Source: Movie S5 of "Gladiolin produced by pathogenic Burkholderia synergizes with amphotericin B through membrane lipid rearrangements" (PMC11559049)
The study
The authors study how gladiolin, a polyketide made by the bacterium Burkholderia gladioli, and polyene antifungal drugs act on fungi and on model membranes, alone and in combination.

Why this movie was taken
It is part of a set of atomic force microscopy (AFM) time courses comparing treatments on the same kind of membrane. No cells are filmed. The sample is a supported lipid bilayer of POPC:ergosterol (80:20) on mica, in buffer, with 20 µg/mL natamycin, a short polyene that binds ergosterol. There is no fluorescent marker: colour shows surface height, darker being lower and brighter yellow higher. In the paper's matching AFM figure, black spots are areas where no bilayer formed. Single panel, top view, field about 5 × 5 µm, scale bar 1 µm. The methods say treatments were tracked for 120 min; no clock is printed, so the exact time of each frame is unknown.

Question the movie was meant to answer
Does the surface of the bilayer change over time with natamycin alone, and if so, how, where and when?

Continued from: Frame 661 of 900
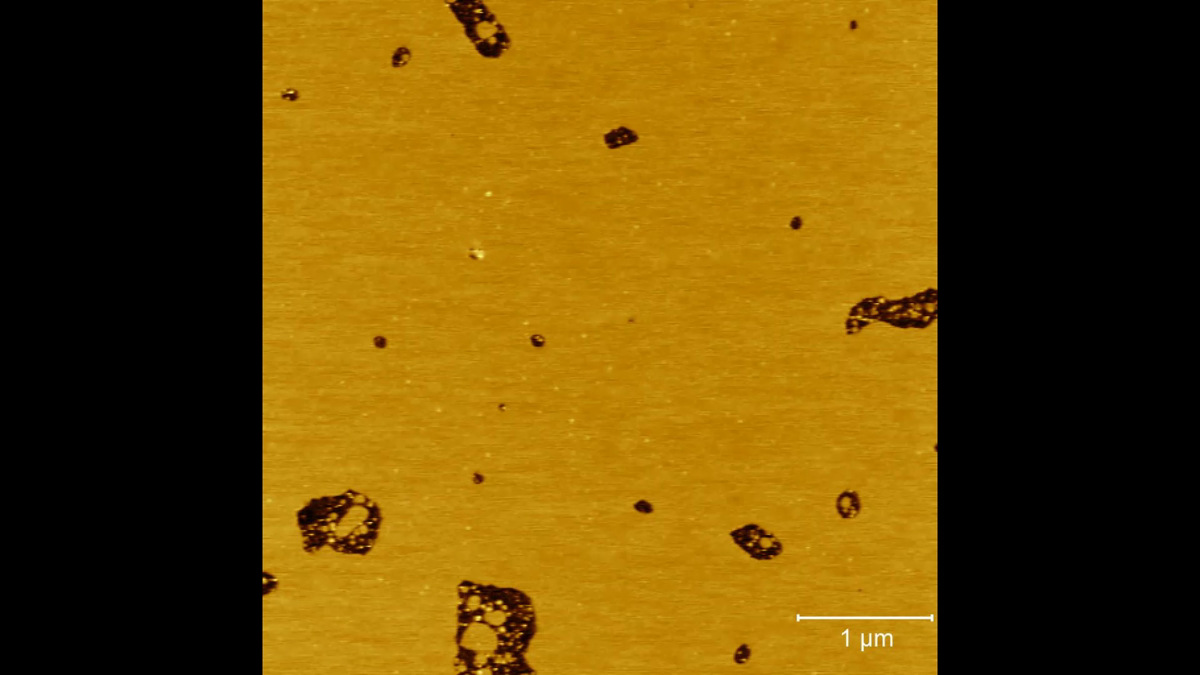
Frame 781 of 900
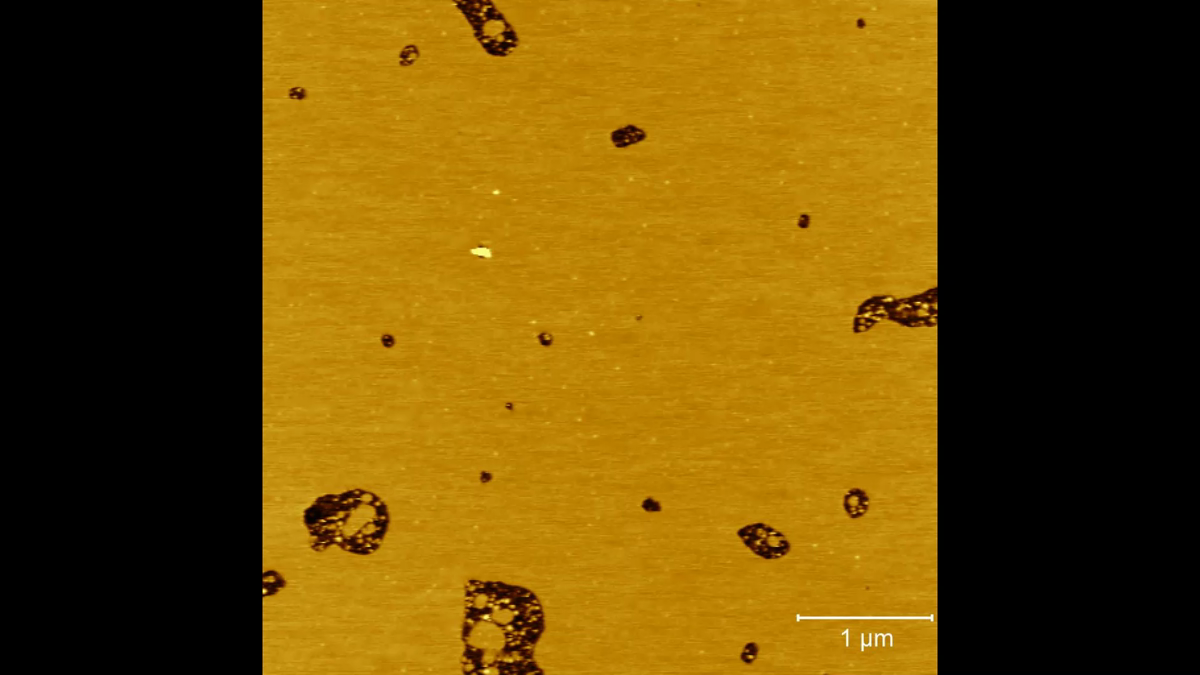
The bilayer holds its structure, and the stepwise narrowing of the gaps does not continue. Several gaps regain a little area, about 5–15%, and the oval gap and the bent end of the long gap look smoother, so part of the earlier narrowing was probably a tip effect. At the large lower-left gap the main island keeps its place, but the lower-left corner draws in gradually over the interval. Lipid may have advanced there, perhaps by joining fragments at the rim, although the shift is close to scan-to-scan variation.

The tall particle is back at full size in the first new scan, after almost vanishing in the last one, and then stays broad and bright, masking nearly all of its small gap. Such a rapid return in the same place suggests that the particle was mostly still there and had been poorly imaged, or that the gap captured new material; growth from natamycin cannot be told apart from these.

The tiny sheet defects persist, neither sealed nor enlarged. With no new pits or raised domains, any natamycin–ergosterol binding still leaves the continuous bilayer visibly intact.

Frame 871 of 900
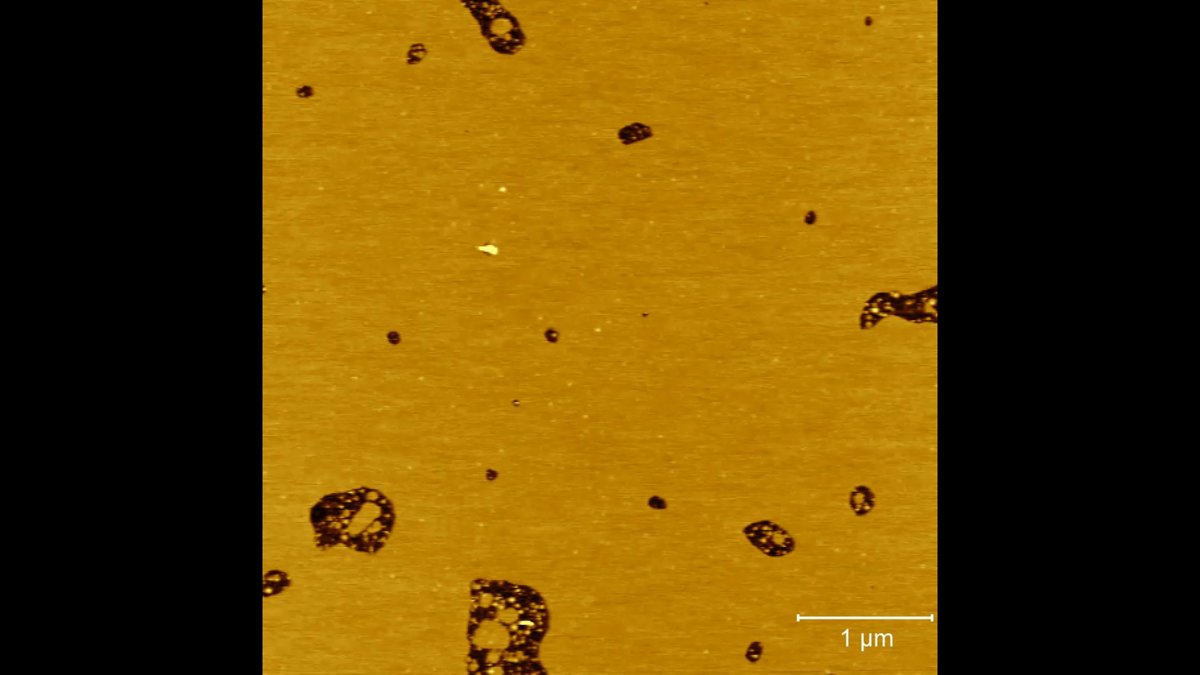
The bilayer ends this interval much as it began, with its rims shifting only locally and reversibly. At the large lower-left gap, the corner that had drawn in broadens again step by step, until it is at least as wide as before. The suggestion that lipid had advanced there is therefore not supported as lasting filling. Fragments at this rim probably attach and detach, or the tip resolves them differently from scan to scan. The main island keeps its place, and the other gaps stay at their narrowed size, changing by a few nanometres or less at the rim.

One tall, bright particle appears beside an island in the big gap at the lower edge, only in the latest scan. It could be a vesicle, a drug aggregate or a fragment moved by the tip. The older tall particle still largely masks its gap.

The tiny sheet defects fade and sharpen without growing. The continuous sheet gains no spreading pits or raised domains, so any natamycin–ergosterol binding has not visibly disrupted it. A uniform thickness change remains untested here.

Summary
POPC forms a fluid bilayer on mica, ordered by ergosterol, which natamycin can bind. Binding is not visible here; AFM reports only surface height and shape. Two scans, from frames 1 and 31, precede the natamycin label and show a nearly level sheet with gaps where lipid probably never fused and lipid patches inside the larger ones. The first two scans after the label, at frames 121 and 151, match them. At frame 181 all gaps narrow at once, and a tall particle appears at one small gap. From about frame 271 to 391 the gaps widen back to near their starting size, with rounder rims, then shrink slightly. At frame 631 they narrow together again and stay so to the end. Such simultaneous steps in separate gaps, reversed once, point mainly to a changing tip; local rounding of rims probably reflects fluid lipid flowing along costly edges. The main gaps and islands persist, probably because adhesion to mica offsets edge tension. The continuous sheet never visibly breaks up, consistent with natamycin's known ability to bind sterol without permeabilising membranes (PMC4911417).

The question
With natamycin alone, the bilayer shows no large change attributable to the drug. The same main gaps and islands are present before the label and at frame 871, and the continuous sheet gains no spreading pits, raised domains or lost areas. In the paper's amphotericin B movie, by contrast, lower patches appear in the intact sheet and spread, and raised patches follow. Here, change is confined to gap rims, specks and adsorbed particles. Rims end about 5–15 nm further in than before the label, a loss of roughly 10–30% of gap area, but this came mainly in two steps, of which the first was reversed. In the drug-free movie, rims move further: one gap loses over 85% of its area while a neighbour grows, and total gap area falls from about 9% to 7% of the field. Drug-free relaxation or the tip could therefore account for everything seen, although the samples differ. A uniform height change cannot be excluded, because levelling and colour scaling hide it. Without a clock, events cannot be timed in minutes.

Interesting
1. A tall particle appears at a small gap in the third scan after the natamycin label, almost vanishes at frame 661 and returns at 691. A small speck was already at that rim before the label. Exposed edges may capture vesicles, fragments or drug aggregates. Its presence is certain, its identity unknown. Test: the same scans with drug on lipid-free mica, plus AFM combined with fluorescence of labelled lipid.

2. Separate gaps narrow, widen and narrow again in step. A changing tip is the likely cause, but slow lipid movement could be hidden beneath it. I am confident of the shared timing, less so of the cause. Test: image a calibration grid before and after, or repeat the scan with a fresh tip, with and without natamycin.

3. Islands and defects only tens of nanometres wide persist, although in the drug-free movie small gaps shrink and larger ones can grow. Debris, stronger mica adhesion in this sample or edge-bound natamycin might hold edges in place. Persistence is fairly certain, the cause a guess. Test: replicate bilayers with matched gap sizes, with and without drug and ergosterol, and measure lipid mobility by fluorescence recovery after photobleaching.

